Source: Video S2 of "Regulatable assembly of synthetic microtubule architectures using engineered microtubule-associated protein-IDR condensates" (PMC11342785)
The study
The authors build synthetic proteins from TPPP, a small microtubule-binding protein of oligodendrocytes with a folded core flanked by disordered sequences, and test how they behave with microtubules in vitro and in living mammalian cells.

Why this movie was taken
It belongs to a set of optogenetic tests of TPPP fragments in living NIH3T3 mouse fibroblasts. Full-length TPPP is fused to mCherry and Cry2, a plant protein that oligomerises in blue light (475 nm). The movie opens with a text card. Three panels then show the same field: mCherry, reporting the TPPP fusion (left, red); SiR-tubulin, a live stain for microtubules (middle, green); and the merge (right). The cells were imaged with a 60x objective. The printed clock ends at 00:05:00, read as 5 min, which matches the 5 min blue-light stimulation in the text; the frame interval is not stated. Scale bar 10 µm.

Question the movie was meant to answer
Does the distribution of full-length TPPP change during blue-light activation, and how does it relate to the microtubules?

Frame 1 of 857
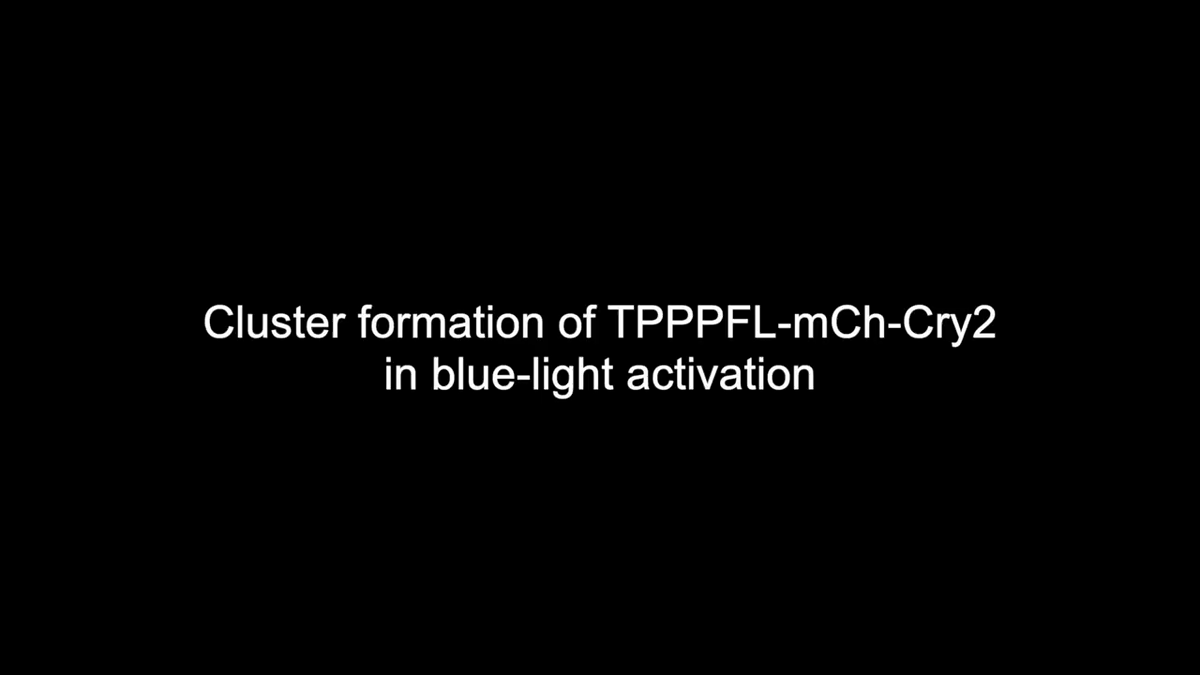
The system is a living NIH3T3 fibroblast making full-length TPPP fused to mCherry and Cry2, alongside its own microtubules. In oligodendrocytes, TPPP is known to bind and bundle microtubules and to promote their assembly; its folded core is flanked by disordered tails, and self-association is thought to help it link filaments. Fibroblasts normally rely on a microtubule array that mostly radiates from near the nucleus, with plus ends growing and shrinking toward the periphery.

Cry2 adds a switch: blue light excites its flavin, and the protein oligomerises within seconds to minutes, reverting in the dark. Each fusion protein then becomes part of a multivalent assembly, so weak TPPP–TPPP and TPPP–tubulin contacts could add up to clusters. These might condense in the cytosol, form along microtubules, or pull filaments together. mCherry will report where TPPP goes and SiR-tubulin where the microtubules are, though SiR-tubulin is taxane-based and can itself stabilise them.

No cell is visible yet, so the starting state of TPPP and the microtubules is unknown. The opening card announces "cluster formation" under blue light, which is the authors' conclusion; the coming frames must show whether clusters appear, and whether they sit on microtubules.

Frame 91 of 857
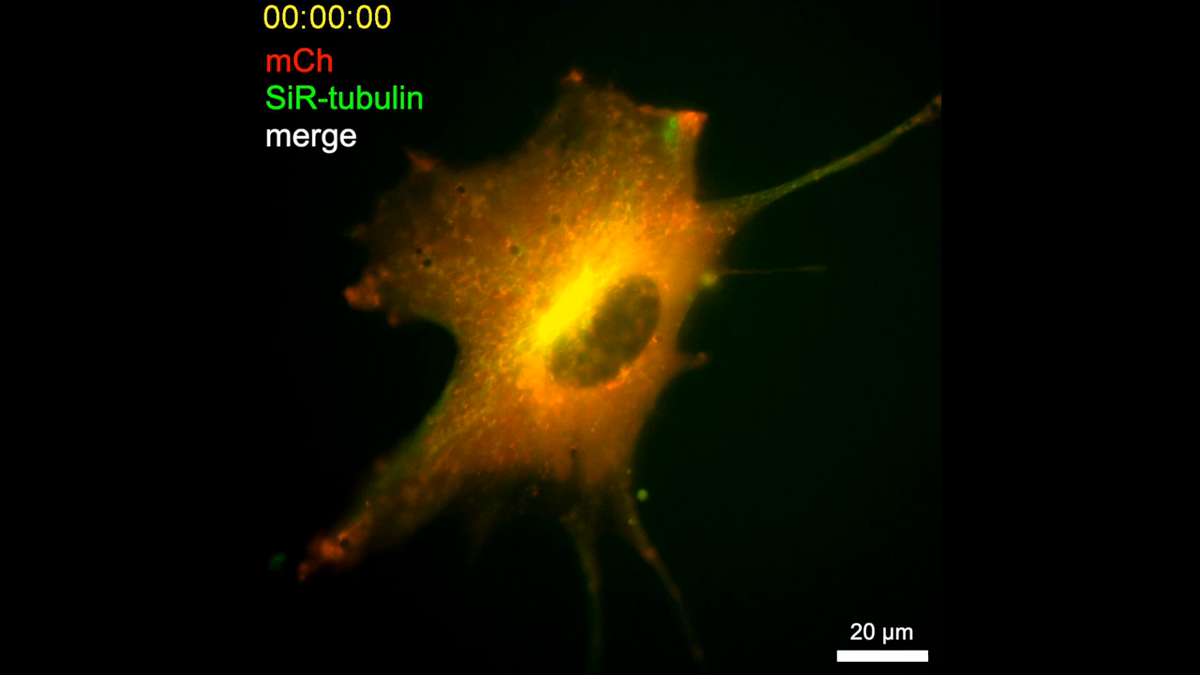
At the start of stimulation, the fibroblast keeps TPPP–mCherry–Cry2 in its cytoplasm: the nucleus is mostly dark, as expected if a fusion of roughly 100 kDa cannot readily diffuse through nuclear pores. TPPP and tubulin signals are strongest together in an elongated zone against one side of the nucleus, probably the centrosome region where microtubules are densest. This fits TPPP binding microtubules there, but the cell is also thick at this point and the merged signal nearly saturated, so overlap alone does not prove binding.

TPPP is not uniform even now. Small puncta and short curved threads dot the diffuse cytoplasmic pool; they could be small TPPP assemblies, fusion on short microtubule stretches, or fusion held in vesicles or other organelles. Protrusion tips carry relatively more mCherry than SiR-tubulin, so some TPPP apparently sits where microtubules are sparse. Light-induced clustering must therefore show as new or growing puncta beyond this baseline.

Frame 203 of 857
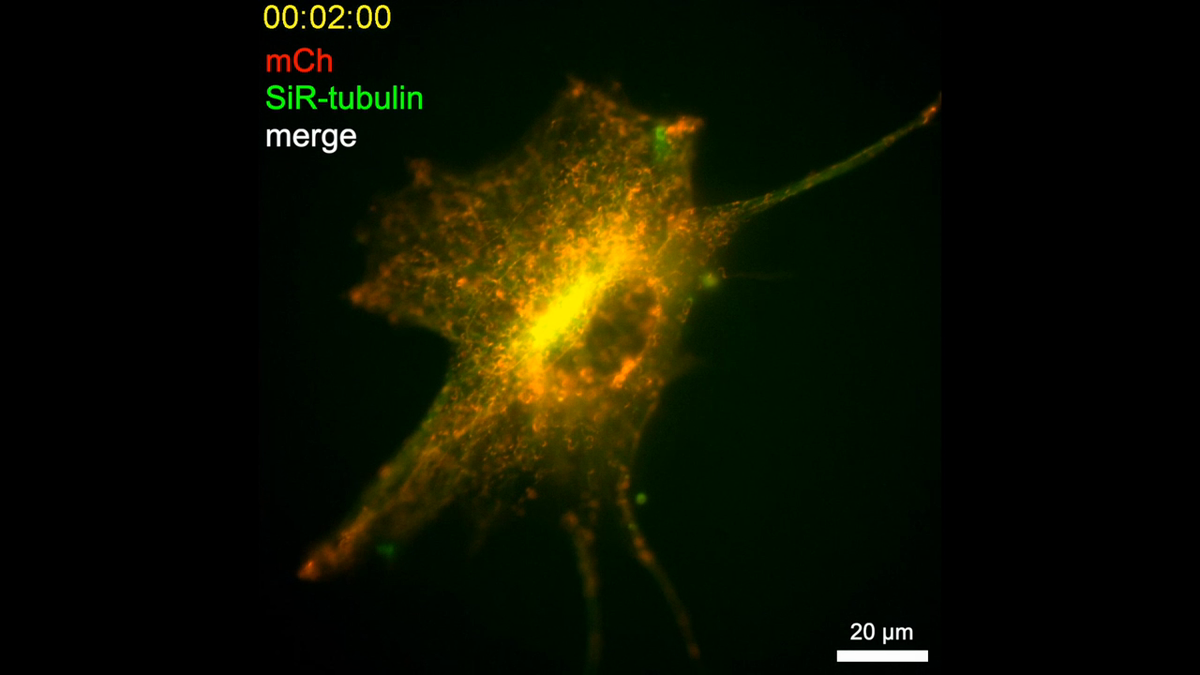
Blue light has driven TPPP–mCherry–Cry2 out of its diffuse pool and into clusters. By the printed 10 s the even cytoplasmic haze already breaks into puncta and short curved threads, from the perinuclear zone to the protrusions; contrast rises further to about 30 s, then changes slowly to 2 min. A few bright patches already at the nuclear edge at 0 s grow into a conspicuous group. This fits Cry2 oligomerising quickly and capturing most free fusion, after which growth slows, probably because the remaining supply is small and large clusters diffuse poorly.

Because clusters arise almost everywhere at once, TPPP probably condenses locally rather than travelling from one site. Many lie in rows or along thin tracks, including in the processes, suggesting that microtubules hold or template them; curved threads and small hollow rings could instead follow organelles. The dense tubulin zone beside the nucleus persists, with no obvious microtubule collapse. mCherry has already dimmed by roughly a quarter, so the yellower clusters at 2 min need not mean tubulin enrichment.

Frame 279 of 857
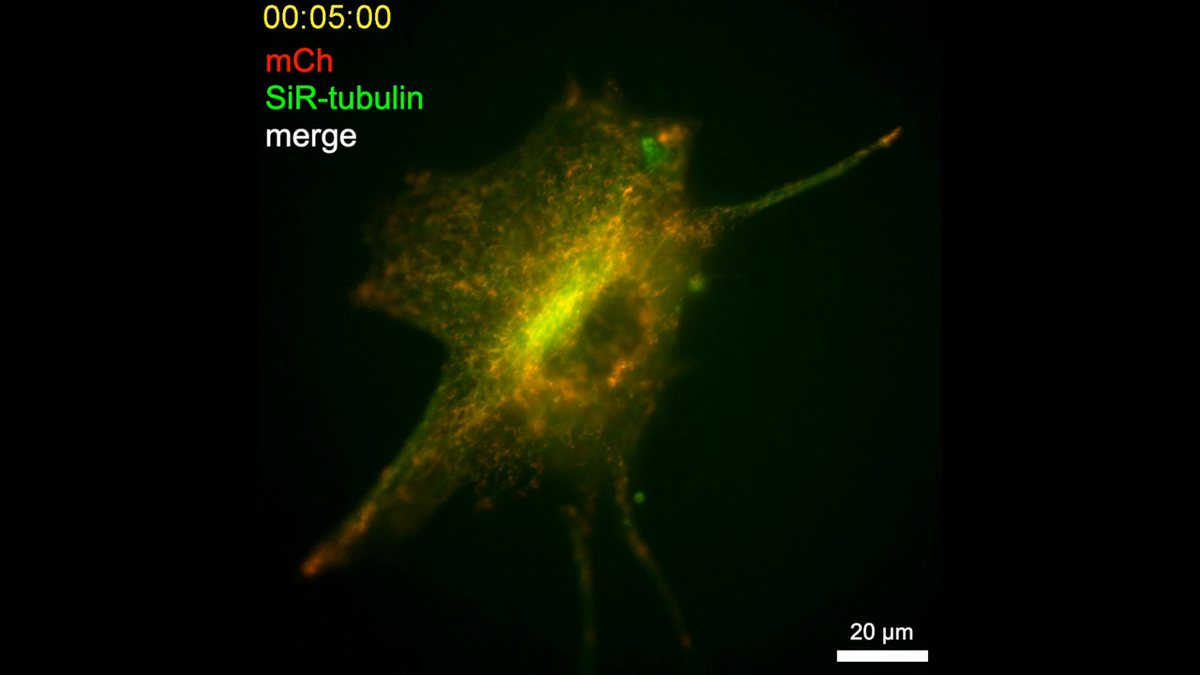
TPPP–mCherry–Cry2 stays clustered under blue light, but the clusters have stopped growing visibly: from 2 to 5 min, puncta and short curved threads remain throughout the cytoplasm. Most available fusion was probably captured early. mCherry falls by about a third across the whole cell, including the nuclear-edge patch, while the tubulin signal becomes relatively stronger. A fall this uniform favours bleaching over tubulin enrichment, though focus drift may contribute.

As the merged signal beside the nucleus becomes less saturated, fine microtubule-like fibres show through, so the array persists without obvious collapse or wholesale bundling. Many TPPP threads are more curved than these fibres, so attachment to organelles remains possible alongside microtubule binding.

The cell also contracts on one side. The long slender process withdraws by at least 12 µm by the printed scale, mostly after 3 min, its TPPP-rich tip moving toward the cell body; the corner protrusion beside it draws in several micrometres, and the nucleus shifts 1–2 µm the same way. Actomyosin tension after weakened adhesion is a likely cause; light stress or TPPP clustering could also contribute.

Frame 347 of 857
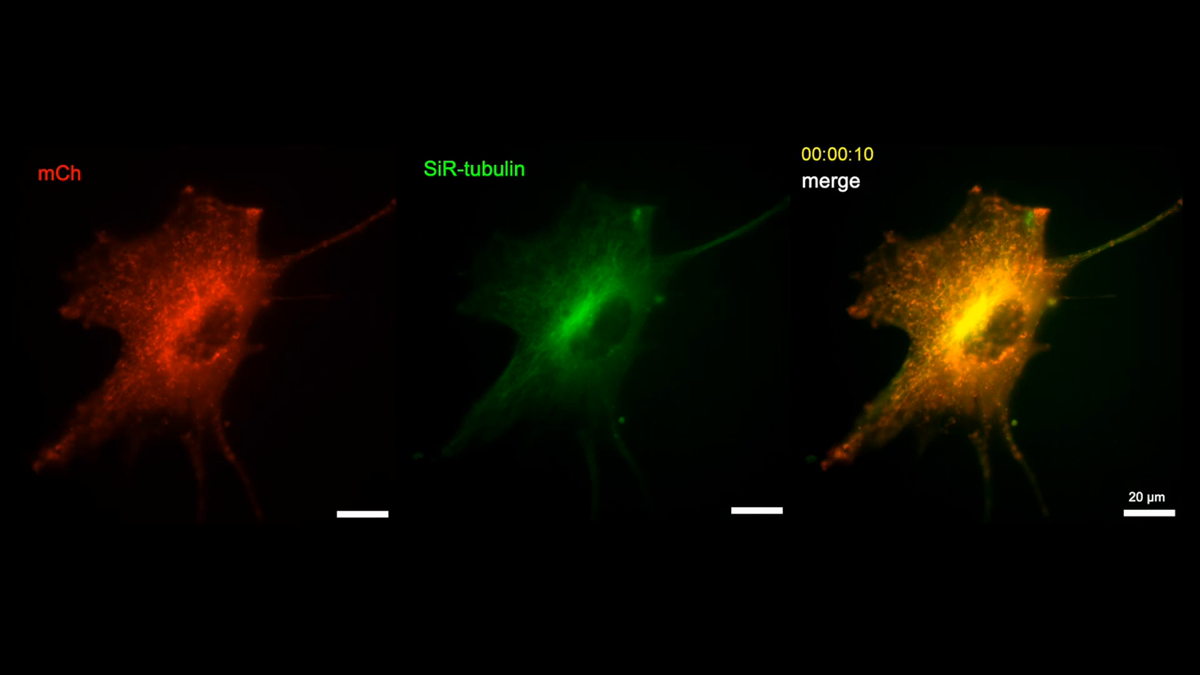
TPPP–mCherry–Cry2 leaves its diffuse pool within the first 10 s of blue light. This is the same stimulation replayed with the channels separated: the clock has reset and the slender process is back at full length, so the mostly diffuse starting state is not dark recovery. At 0 s the fusion fills the cytoplasm, outlining small dark spots that are probably vesicles or vacuoles. By 10 s puncta and short curved threads have replaced much of that haze everywhere. Such speed suits Cry2 oligomerisation joining nearby molecules, perhaps growing on the few assemblies already present. The mottling now crossing the nuclear shadow could be clusters in cytoplasm above or below the nucleus, or inside it.

The microtubule array does not follow this change. SiR-tubulin keeps its dense juxtanuclear zone and radiating fibres, without a speckle pattern as strong as the TPPP clusters. At most a faint rise lies under them, which could be a little tubulin gathered with TPPP or mCherry light leaking into that channel. Attachment of clusters to existing microtubules remains possible.

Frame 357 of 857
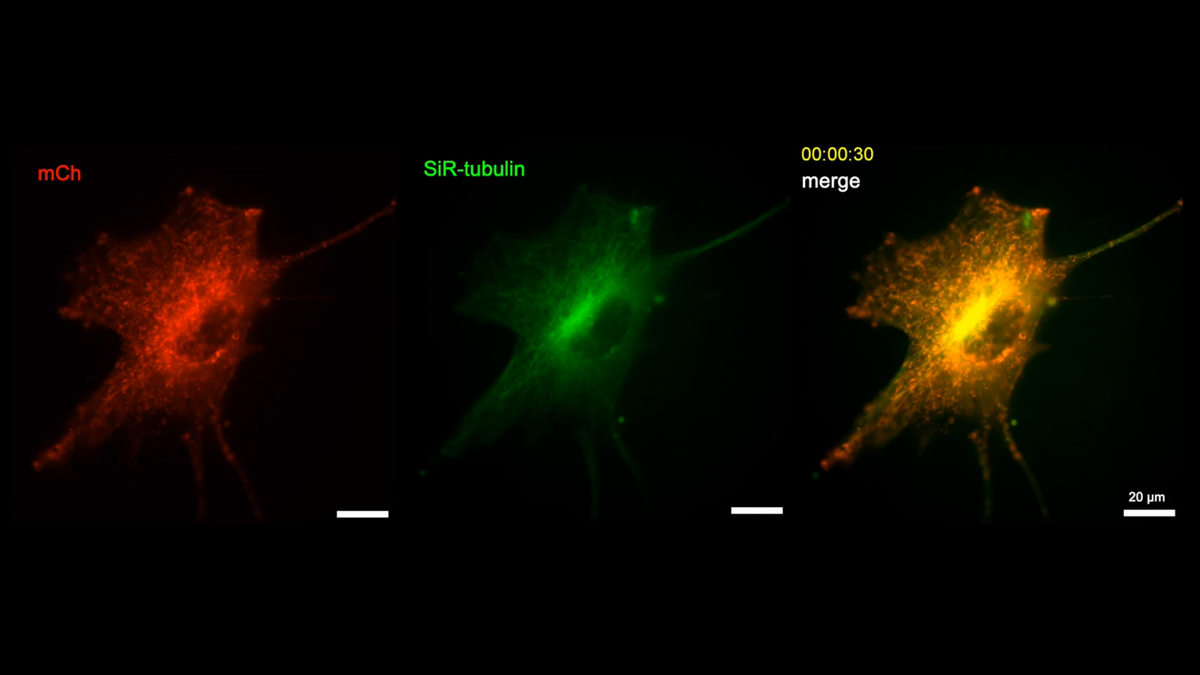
TPPP–mCherry–Cry2 is now finishing its capture into clusters. Between 10 and 30 s the remaining cytoplasmic haze thins, while puncta and short curved threads stand out more sharply, with most of the gain by 20 s. The clusters at the nuclear edge farthest from the dense tubulin zone also brighten. This slowing suits a shrinking supply of free fusion: Cry2 oligomers that formed in the first 10 s probably keep recruiting nearby molecules. Clusters sharpen roughly where they already were, so local growth explains this better than long-range transport.

SiR-tubulin keeps its juxtanuclear focus and radiating fibres. A faint rise in its signal accompanies the clusters, changing in step with mCherry, so leakage from mCherry is as likely as tubulin recruitment. The fibres look slightly crisper too, so a small focus shift may account for part of the apparent cluster sharpening. In the slender, tubulin-containing process, TPPP sits as separate beads, compatible with attachment to microtubules, although confinement in so narrow a space would also line them up. That process has not shortened yet, so clustering comes first.

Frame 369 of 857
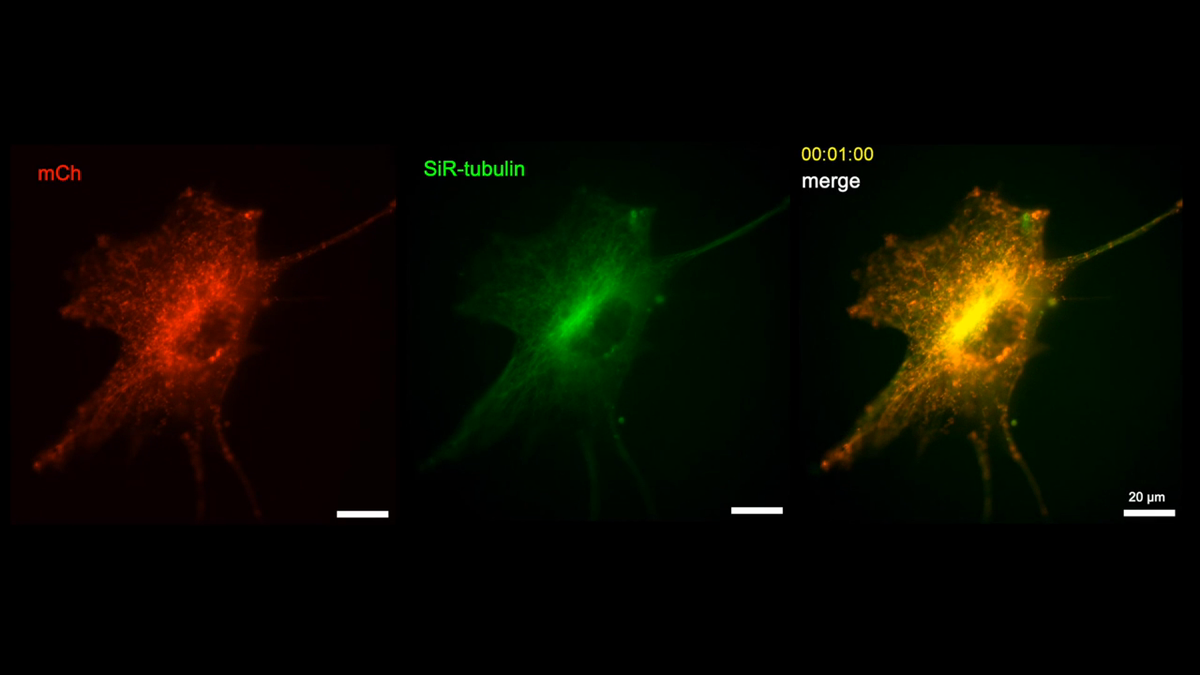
TPPP–mCherry–Cry2 has entered a slow phase: from 30 s to 1 min, puncta and short curved threads keep their overall distribution and gain only a little contrast. The clearest change is at the nuclear edge opposite the dense tubulin zone, where neighbouring clusters become a more prominent beaded arc. They may be recruiting the last free fusion or coalescing in the crowded perinuclear cytoplasm, although membranes there could also hold them in place. The cell-free background also lifts from about 40 s, so display scaling may exaggerate the brightening and the yellower merge; neither shows tubulin enrichment.

SiR-tubulin still marks the same juxtanuclear focus and radiating fibres, without new bundles. Its signal is faintly raised along the arc, far less than mCherry, so a little tubulin there cannot be told from mCherry leakage. The clusters therefore seem to settle within an existing array rather than reorganise it. In the slender process, TPPP remains beaded along the continuous tubulin signal and the length holds. The corner protrusion beside it, however, has drawn in by about 1–2 µm since 0 s; whether that began before the light is unknown, so it cannot be credited to clustering.

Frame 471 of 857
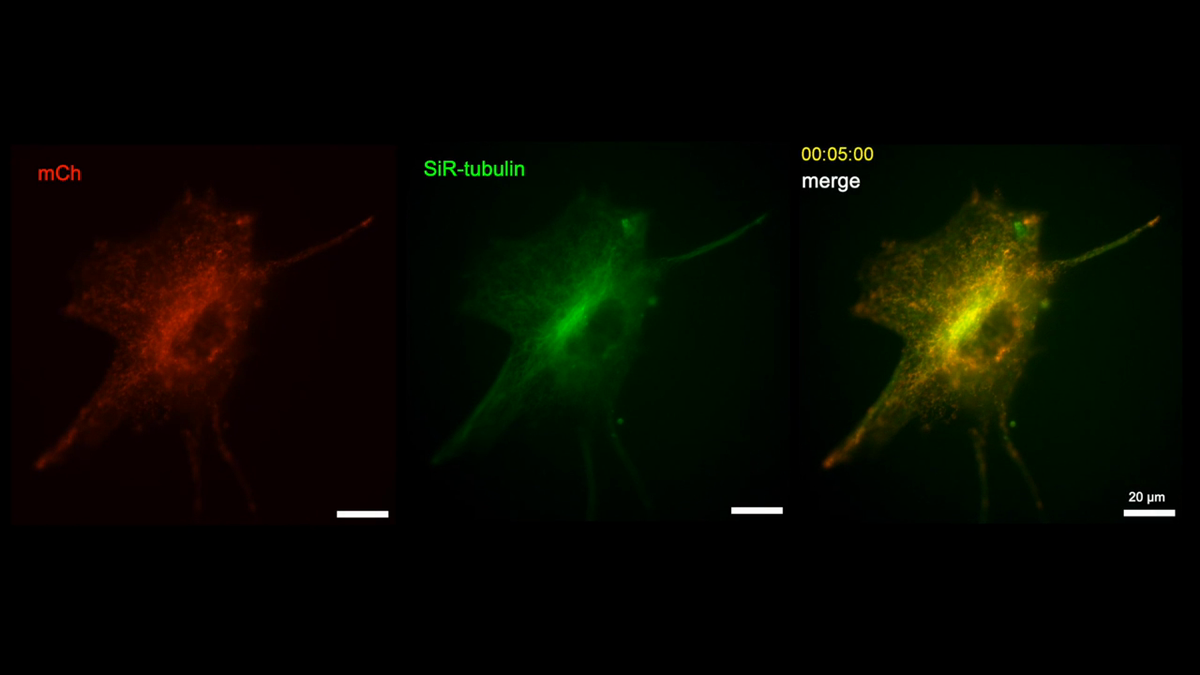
TPPP–mCherry–Cry2 stays clustered from 1 to 5 min with no obvious new growth, and the separated channels now settle the merge question. mCherry fades by roughly 40% while SiR-tubulin loses only about a tenth, so the yellower merge comes mainly from mCherry loss, not tubulin recruitment. Puncta and the beaded nuclear-edge arc dim in place without the haze returning, which favours bleaching over dissolution. SiR-tubulin is faintly raised along that arc, but with no prominent fibre or bundle there, so dense microtubules are probably not what concentrates TPPP; mCherry leakage may supply some of the faint signal.

The juxtanuclear tubulin focus and radiating fibres persist, so clustering does not visibly dismantle the array. The slender process withdraws gradually after about 2 min, by at least 12 µm because its tip starts near the field edge. It stays straight as its tubulin signal shortens with it, suggesting retraction under tension. The neighbouring corner protrusion also draws in, by roughly 6 µm in all, and the nucleus shifts 1–2 µm away from this side while the opposite tips do not follow, so the cell body itself is moving. Its microtubules could depolymerise or slide inward. Without an illuminated cell lacking TPPP, light stress and TPPP effects cannot be separated.

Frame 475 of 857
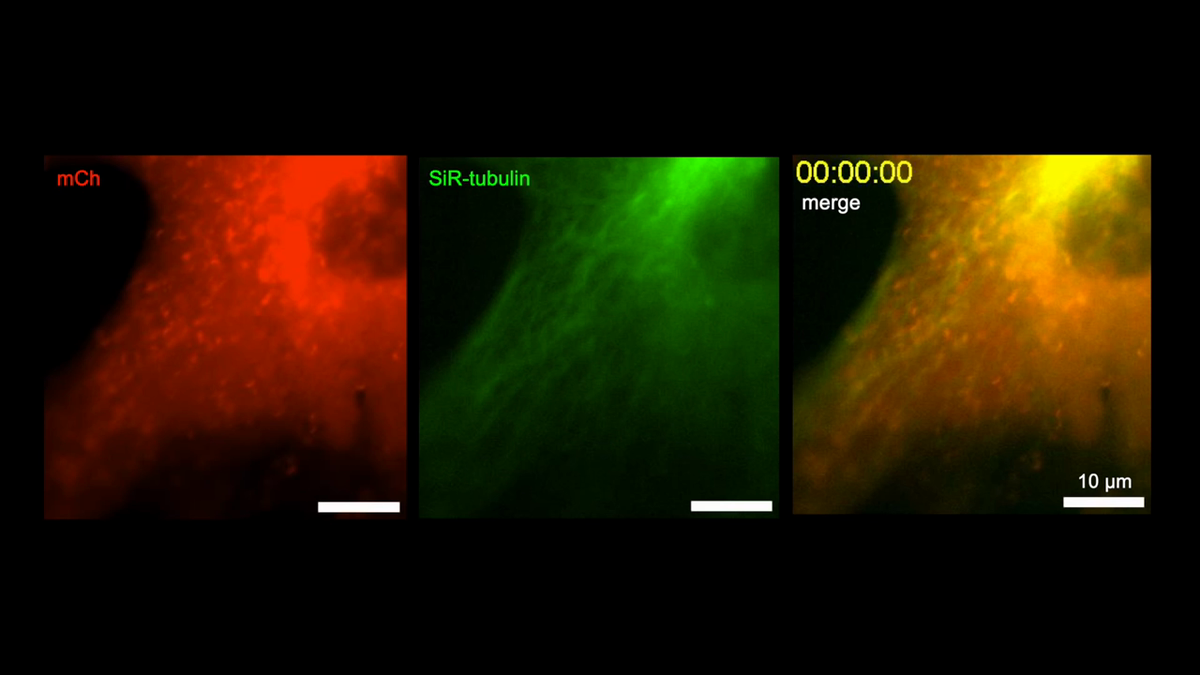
TPPP–mCherry–Cry2 is back at its pre-clustering state: the clock has reset to 0 s and the movie now replays, enlarged, what appears to be the same fibroblast's cytoplasm beside the nucleus, so the return of diffuse fusion is not dark recovery. A bright haze still fills the cytoplasm, but distinct puncta and short rods already stand within it. Such seeds could come from TPPP self-association, overexpression, stray or first-exposure light, or fusion held on vesicles, and may be where light-driven clusters later grow.

Individual microtubule-like fibres now resolve, curving from the dense juxtanuclear zone along the concave cell edge. Many TPPP spots lie among them, some elongated roughly along their course. SiR-tubulin is slightly raised under about three quarters of these spots, more often than chance placement would give, so part of the fusion may already sit on or beside microtubules. The rise is too weak to exclude mCherry leakage or organelles that exclude both signals. TPPP does not coat the fibres evenly. The haze near the nucleus is saturated, so binding there cannot be judged.

